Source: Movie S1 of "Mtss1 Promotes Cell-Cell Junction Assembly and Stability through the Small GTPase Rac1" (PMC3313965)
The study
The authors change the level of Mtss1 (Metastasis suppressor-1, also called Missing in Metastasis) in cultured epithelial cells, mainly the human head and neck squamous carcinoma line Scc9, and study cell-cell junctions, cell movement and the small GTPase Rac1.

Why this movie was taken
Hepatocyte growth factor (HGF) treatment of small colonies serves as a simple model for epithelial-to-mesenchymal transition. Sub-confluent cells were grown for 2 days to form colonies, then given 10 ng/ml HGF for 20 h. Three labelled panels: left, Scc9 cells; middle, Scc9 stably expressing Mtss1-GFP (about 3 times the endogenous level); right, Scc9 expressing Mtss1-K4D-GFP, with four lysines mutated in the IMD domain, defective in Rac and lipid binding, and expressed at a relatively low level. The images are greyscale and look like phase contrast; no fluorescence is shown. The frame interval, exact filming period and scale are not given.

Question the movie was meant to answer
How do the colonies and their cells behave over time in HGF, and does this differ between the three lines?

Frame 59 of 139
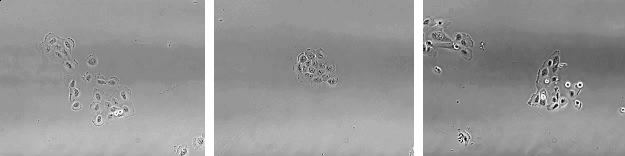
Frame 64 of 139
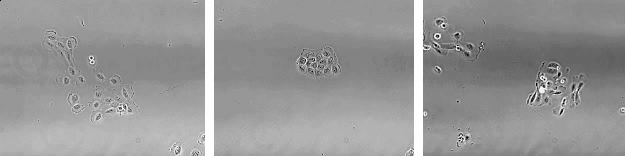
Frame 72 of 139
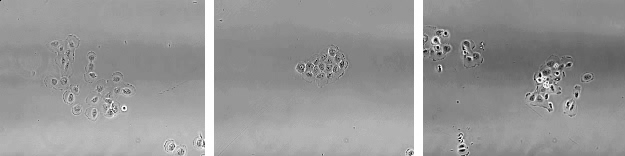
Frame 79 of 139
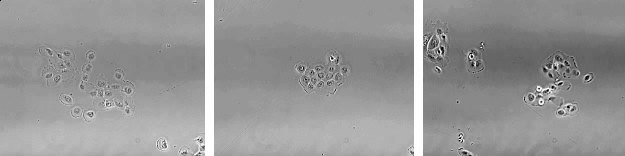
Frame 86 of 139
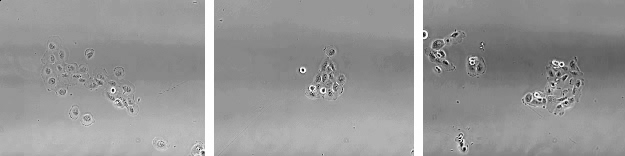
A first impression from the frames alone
A very large, granular K4D cell seems to round up and respread as one cell without dividing. Seen: the large cell with a coarsely speckled centre is spread at frame 60. At frame 64 a bright round cell occupies its place and stays round to about frame 72. At frame 75 that spot holds a big pale circle, and by 79-86 a single large granular cell with no obvious sister. Most other divisions here split within two to four frames of rounding. Inference: failed cytokinesis or mitotic slippage, which could create or maintain a giant polyploid cell. These cells are much larger than island cells from frame 1, so the line may be mixed in ploidy, which could affect adhesion and traction. The notes treat them only as 'large neighbours'. Caution: a second granular cell lies next to it at the divider, so the two could be confused, or a smaller cell could have rounded on top.

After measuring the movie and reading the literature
Giant cell rounds, does not divide, later dies
One unusually large cancer cell rounded up as if to divide, stayed round roughly two to four times longer than most dividing neighbours, flattened again as a single cell, and some 40 frames later shrank and probably died.

No chromatin or spindle label exists in this film, so mitosis is inferred from shape, and ploidy and cause are untested. What can be tested is whether one giant cell rounded and respread undivided, and it did (1 of 1 cell).

The cell is one of two oversized, coarsely speckled cells beside the smaller K4D island. At frame 62 it is spread; at 63 half-rounded; at 64 a bright ball on a bare footprint, with the surrounding cells and the second giant still present. It stays a ball to 71, its rim widens over 72-75, and from 76 one granular cell lies there. A radial brightness profile shows the ring appear and vanish on that schedule. No two-lobed stage is seen.

Twelve readable divisions across the three panels spent two to four frames fully round by eye and then split. An automatic ring score agreed for 9 of 12 (2-4 frames) and gave 12 frames for the giant, including its slow widening. The other three controls gave 6, 9 and an unusable 70 because daughters or neighbours were counted, and a looser threshold failed more widely. The delay is therefore about two- to fourfold.

The likeliest reading is a delayed mitosis that ended without division, slippage more often than a regressed furrow; the irregular outline at frame 67 keeps the second open. A non-mitotic contraction remains possible: the cell dies later, and the ball at 64-66 is no bigger than a normal dividing cell.

The respread cell can be followed to 115, blebs and contracts at 111-117, and then sits as a bright, lobed, nearly motionless body to the end. So this event does not sustain a giant lineage here. The second giant shows at least three lobes at 90-92, though the panel edge cuts it.

Nothing ties this to K4D. Three of three K4D control cells divided, and one normal-sized Mtss1-GFP cell stayed round without dividing for nearly fifty frames before it was lost. Movies S2 and S3 were only sampled; they contain large cells but no scored failure.

The source paper does not treat division or ploidy in the text read. Fig 1B includes a large granular cell in the same field, unremarked; Fig 1C has no nuclear stain; Figs S1 and S2 concern wounds and spreading. Rare spontaneous slippage, with death or multipolar division as fates, is already described in other cancer lines (PMC6721694). What is left is one more example, of low interest unless failure rates with a chromatin label differ between lines.

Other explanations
1. Non-mitotic contraction and recovery (stress, partial detachment): about 17%. For: later death, long round stage, no metaphase plate resolvable, ball small for a giant at 64-66. Against: closed ring like dividing cells, abrupt onset, orderly respreading.
2. Identity error (small cell on top, or swap with the second giant): about 5%. For: crowded corner, small ball at 64-66. Against: neighbour roster conserved 62-64, footprint bare, second giant separately visible, ball widens continuously into the granular cell over 72-76.
3. Hidden daughter: about 3%. Against: no two-lobe stage, no extra cell afterwards.
4. K4D-specific division defect (a cause, so outside the sum): unsupported. 3 of 3 K4D controls divided, and 1 normal-sized Mtss1-GFP cell stayed round without dividing from about frame 82 to 130, then was lost from view (the automatic track continues to 139 only by jumping to another cell).

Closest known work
Nearest, PMC6721694 (opened, passages): live imaging of MGC-803 and MCF-7 cancer cells; mitotic slippage is spontaneous but rare (99.3% and 98.2% of control mitoses divided normally), and the polyploid products divide in two, divide multipolarly or die. Same: mitotic cell that returns to interphase undivided, later death as one fate. Differs: cell line, heat stress, many events. Left as new: only one unlabelled example in an Scc9-derived line.
PMC9957731 (opened, passages): endomitosis and nuclear division without cytokinesis in giant ovarian cancer cells.
PMC2376110 (opened, passages): multipolar mitoses and multinucleate cells in head and neck tumour lines, linked to bridges that may prevent cytokinesis.
PMC11615175 (opened): MTSS1 review, no match for mitosis, cytokinesis or polyploid.
Not opened, abstracts only: PMC12839969 (MIM and furrow extension in fly embryos), PMC13672370 and PMC6274067 (slippage and its fates).

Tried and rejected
Swap or small cell on top: not supported by tracking. Splice: none. Free ring tracking over whole panels: too many false or merged tracks. Seeded ring durations: usable for 9 of 12 controls at threshold 60, unreliable at 45. K4D specificity: counter-example in Mtss1-GFP. Absolute time: interval not given; 20 h over 139 frames would be about 8.6 min a frame, an assumption. Ploidy from size: not measurable here.

